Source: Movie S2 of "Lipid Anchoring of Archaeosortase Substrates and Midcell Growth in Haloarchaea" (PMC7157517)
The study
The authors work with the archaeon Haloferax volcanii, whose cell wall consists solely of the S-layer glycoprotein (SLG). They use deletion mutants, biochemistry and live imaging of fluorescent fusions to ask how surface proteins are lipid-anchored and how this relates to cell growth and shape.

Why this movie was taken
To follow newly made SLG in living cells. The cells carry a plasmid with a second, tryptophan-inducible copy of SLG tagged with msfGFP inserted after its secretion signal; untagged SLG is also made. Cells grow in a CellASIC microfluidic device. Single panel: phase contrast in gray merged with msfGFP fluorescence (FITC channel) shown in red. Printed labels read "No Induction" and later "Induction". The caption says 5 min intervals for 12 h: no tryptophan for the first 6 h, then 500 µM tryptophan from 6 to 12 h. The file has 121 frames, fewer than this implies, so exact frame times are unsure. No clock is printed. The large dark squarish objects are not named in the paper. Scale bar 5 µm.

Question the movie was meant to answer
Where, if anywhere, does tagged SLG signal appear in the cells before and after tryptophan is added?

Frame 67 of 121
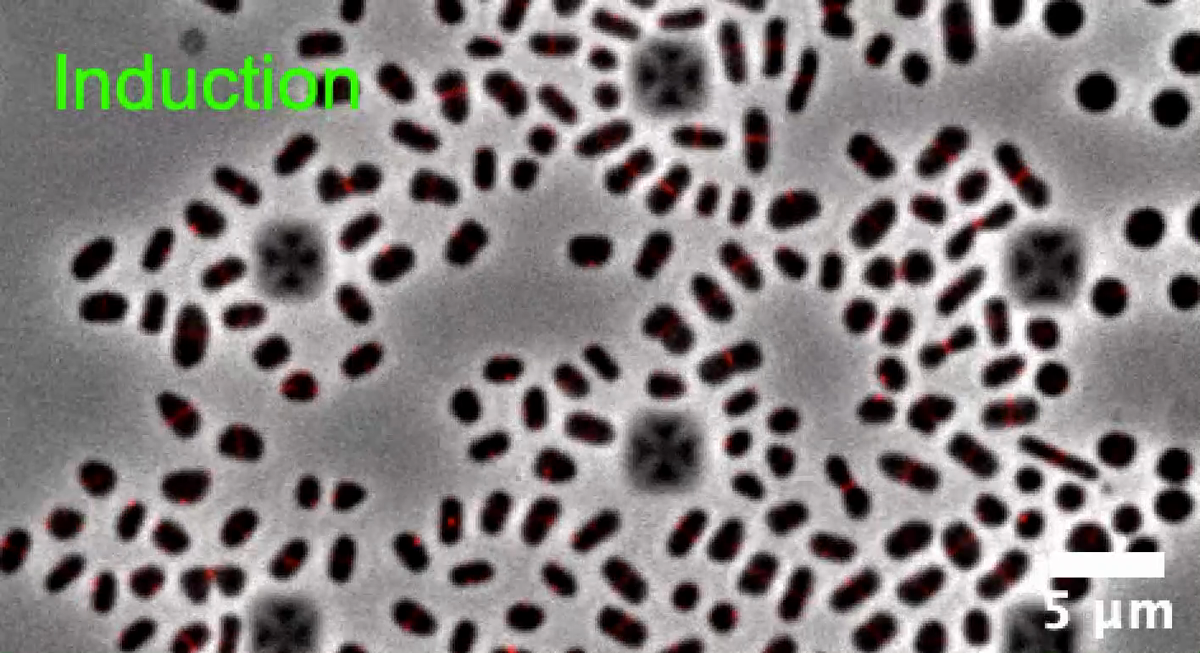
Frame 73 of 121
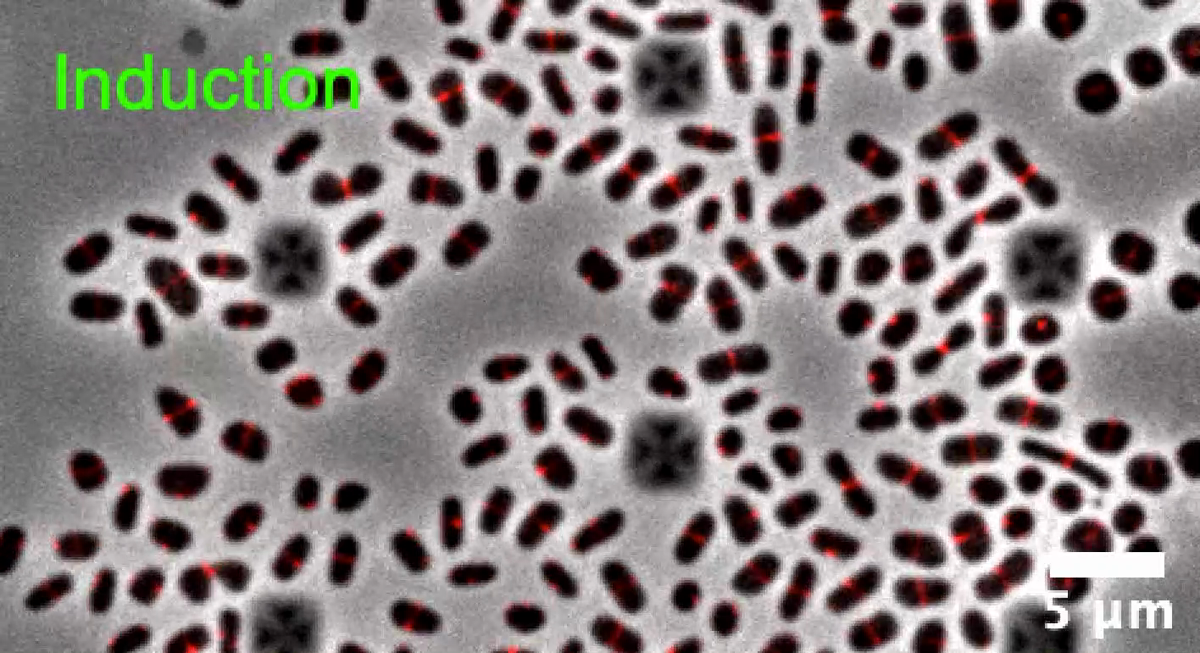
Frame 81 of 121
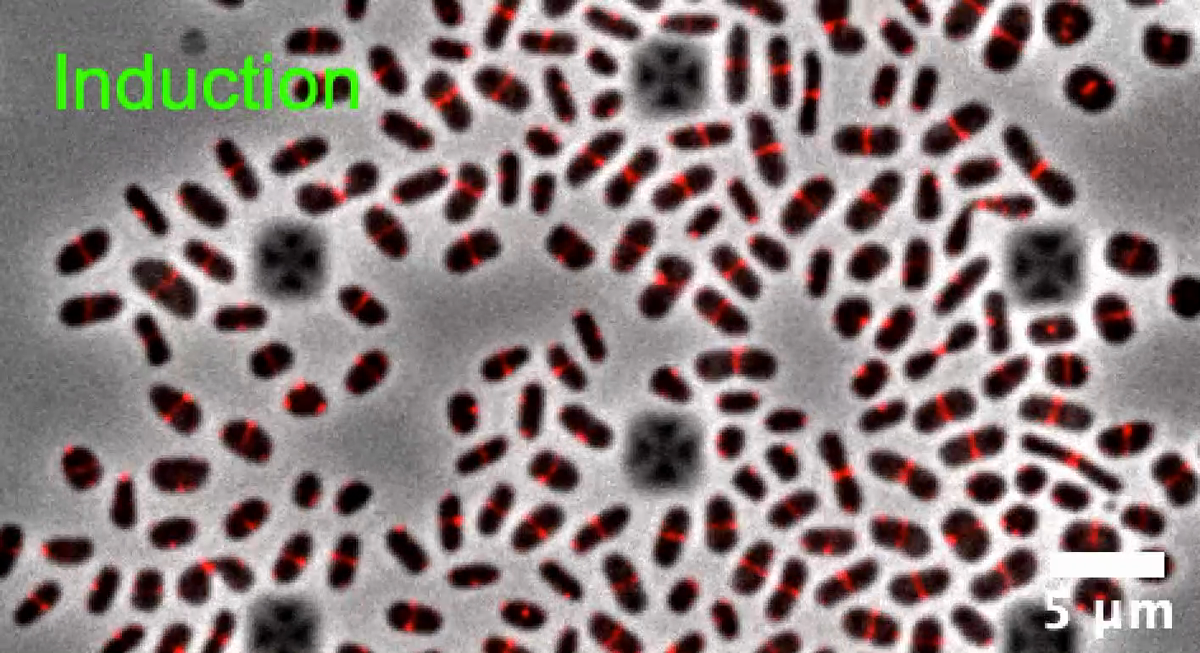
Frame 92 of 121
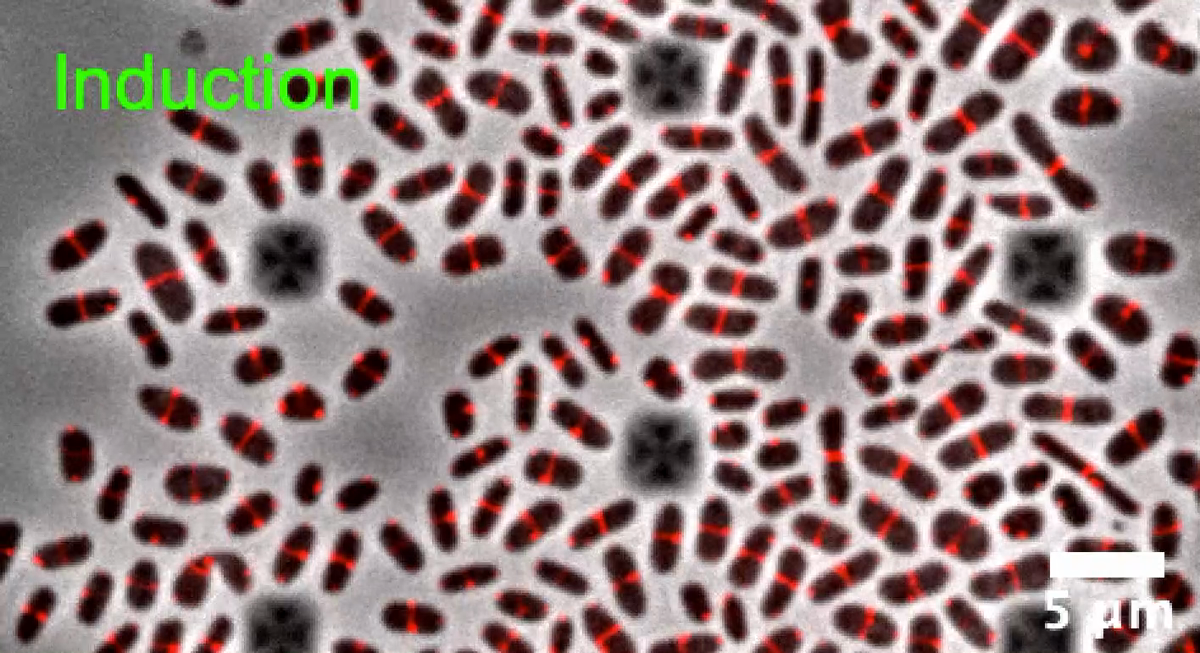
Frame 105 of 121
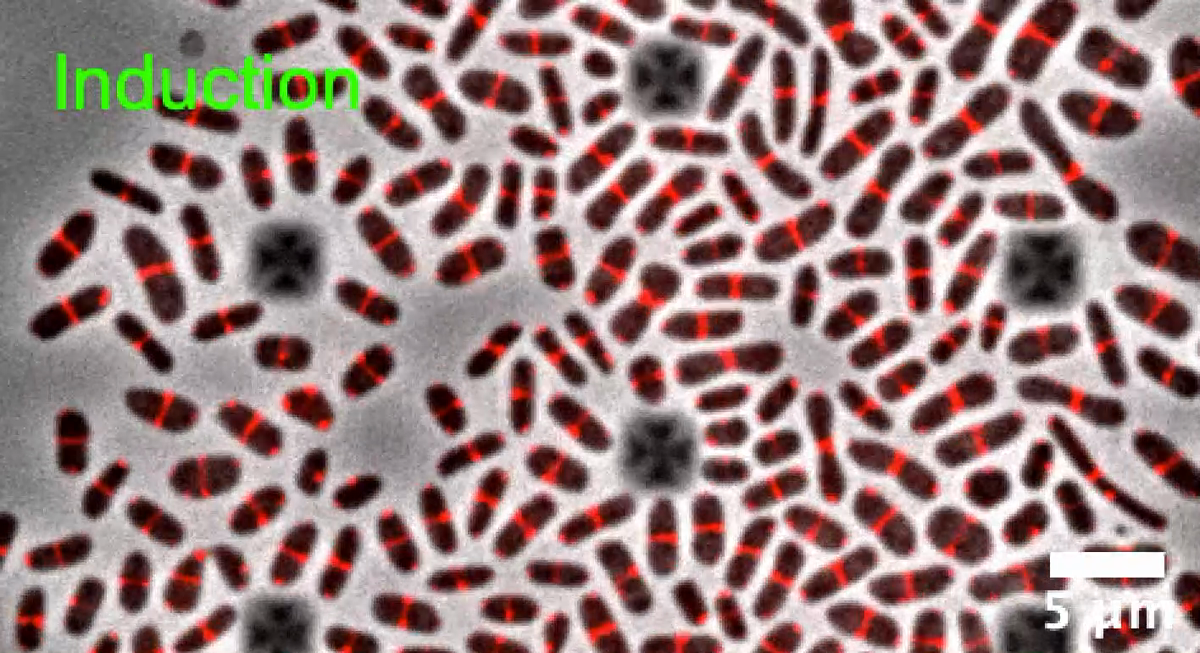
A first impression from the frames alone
New tagged SLG accumulates as a narrow midcell band, often before any waist forms. Seen: after the induction label, signal does not coat the surface evenly. By frame 67 most elongated cells have a transverse midcell band, and many of these cells have no waist, so extra folded envelope cannot explain the band. Inference: S-layer export or insertion is concentrated at the future division plane well before constriction, so midcell would be a growth zone as well as a septation site. Selective capture there of SLG delivered elsewhere is not excluded.

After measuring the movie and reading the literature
Tagged wall protein gathers in a midcell ring
When cells of a salt-loving archaeon are made to produce a fluorescent copy of their wall protein, part of it collects in a thin ring at midcell before any pinching, as the authors reported; in 60 followed cells the ring stayed under 0.6 µm wide while cells lengthened by about two thirds without dividing, so the movie shows where protein gathers but does not show new wall spreading from there.

Haloferax volcanii has a wall made of one protein, SLG. After tryptophan is added, a second, GFP-tagged SLG is made. The first reader saw it gather at midcell before the cell pinches and inferred a midcell growth zone.

What was not tested comes first: there is no pulse-chase, no surface-only label, no exported-GFP control and no vector-only movie. The cause of the band is therefore inference, and everything here rests on one field.

The sighting holds. Before signal appears, the brightest point of elongated cells is in the middle fifth in 12-16%. At frame 67 it is there in 73%; 72% of 85 cells have a band, and 95% of those are not narrowed at it. A stricter rule in 60 tracked cells finds 38 banded at frame 69 and 57 at frame 121. Onset near frame 61 is approximate.

It is not new. The paper states that SLG-msfGFP accumulates at midcell, shows this field in Fig. 4C, includes soluble msfGFP as a control and concludes that nascent SLG is targeted to midcell. Midcell or septal S-layer insertion is also known in Caulobacter and C. difficile.

The growth-zone inference is only partly supported. Between frames 69 and 121 median length rose from 1.84 to 3.09 µm, while the band went from 0.36 to 0.44 µm; 0 of 60 bands ended wider than 0.6 µm, though 9 of 60 widened by at least 0.2 µm. If banded SLG were left in a wall growing only from midcell, about 0.72 µm would be expected; 90% of cells fall below their prediction, although 10-25% midcell growth would be hard to tell from none. Fig. 5B draws new SLG moving outward; this is not visible for the ring. Against my own reading, the band holds only about 30% of each cell's red; the rest is diffuse, also increases, and could be cytoplasmic or already spread along the surface. The authors themselves doubt that the fusion joins the lattice, so growth from midcell by untagged SLG remains possible.

Division nearly stops as signal rises: 46 of 58 cells followed for 30 frames divided before induction, 0 of 215 after, with 34 of those lost; a second rule finds 7 events in 8,986 cell-frames after, against 95 in 4,330 before. The paper reports severe defects after long or strong induction; I found no mention of this early halt. The fusion is a likely cause, but tryptophan, crowding and light are not excluded.

Movie S1 shows FtsZ1, ArtA and HvPssA bands of similar width, many unwaisted, in dividing cells. Its ArtA and HvPssD panels are near-identical in phase (r = 0.99) and should not be counted as two; I cannot say why.

Conclusion: observation confirmed and already published; early concentration at midcell supported; growth zone neither shown nor excluded by this movie.

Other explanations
1. Midcell growth zone that lays down tagged SLG and leaves it in the wall (paper's Fig. 5B, first reader). About 15%. A simple model predicts median width 0.72 µm if all growth is midcell, 0.67 if half; observed 0.44, below prediction in 90% and 100% of 60 cells; 25% midcell growth predicts 0.48, and 10% predicts 0.43, which fits. The model uses band signal only and ignores the diffuse 70%, so it weakens but does not exclude this. Midcell growth by untagged SLG is untouched.
2. Delivery everywhere, then capture at midcell. About 20%: the diffuse flank signal fits; no flank-first stage seen, but early frames are too faint and compressed to tell.
3. Overproduction fault: fusion jams or aggregates at the division ring and blocks division. About 40% as a contributor (overlaps the above). Division halts as signal rises and the paper reports severe shape defects; against simple aggregation, a regular transverse ring is seen from early frames.
4. Extra folded envelope at a waist: below 3%; 95% of banded cells at frame 67 have no waist.
5. Display or bleed-through artefact: below 3%; same measure gives no band before induction.
6. Division halt from tryptophan, crowding or light rather than SLG: cannot tell; no vector-only movie (routine medium does contain 50 µg/ml tryptophan).

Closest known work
Nearest: PMC7157517 (source, opened): same band, same growth-zone claim. Left as new: only the measurements (narrow ring in 60/60 cells at frame 121 despite growth, 0/215 followed cells dividing, about 30% of red in the band).
PMC11026435 (opened passages): Caulobacter pulse-chase, new S-layer at poles and midcell, localised insertion kept when division is inhibited; same idea, direct surface test, bacterium.
PMC7445750 (opened passages): C. difficile, new S-layer at septum and sites of wall synthesis; bacterium, immunolabel.
PMC8187382 (opened passages): H. volcanii SepF with FtsZ1/FtsZ2 at midcell; cites earlier reports of S-layer incorporation at the cell centre in several archaea (including Wirth 2011, not opened; search a check did not find it).
PMC8640222 (opened, keyword check): H. volcanii S-layer structure; the matches were in its reference list, which includes the source paper.
PMC6805947 (abstract only): Sulfolobus S-layer knockdown impairs division; different perturbation.

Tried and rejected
Off-centre marks as fiducials for surface growth: none tracked; never shown able to find one, so uninformative. Transverse profile to decide wall versus cytoplasm for flank signal: inconclusive, changes shape with time and the gray level also rises inside cells. First Movie S1 script ran out of memory, redone in a check. Movie S1 panels loop, so only frames 1-140 were measured. Hours not used: 121 frames do not match 12 h at 5 min. Track selection: 60 of 90 started tracks were complete, chosen backward from frame 121, which favours cells that do not divide; the division counts come from separate forward following.

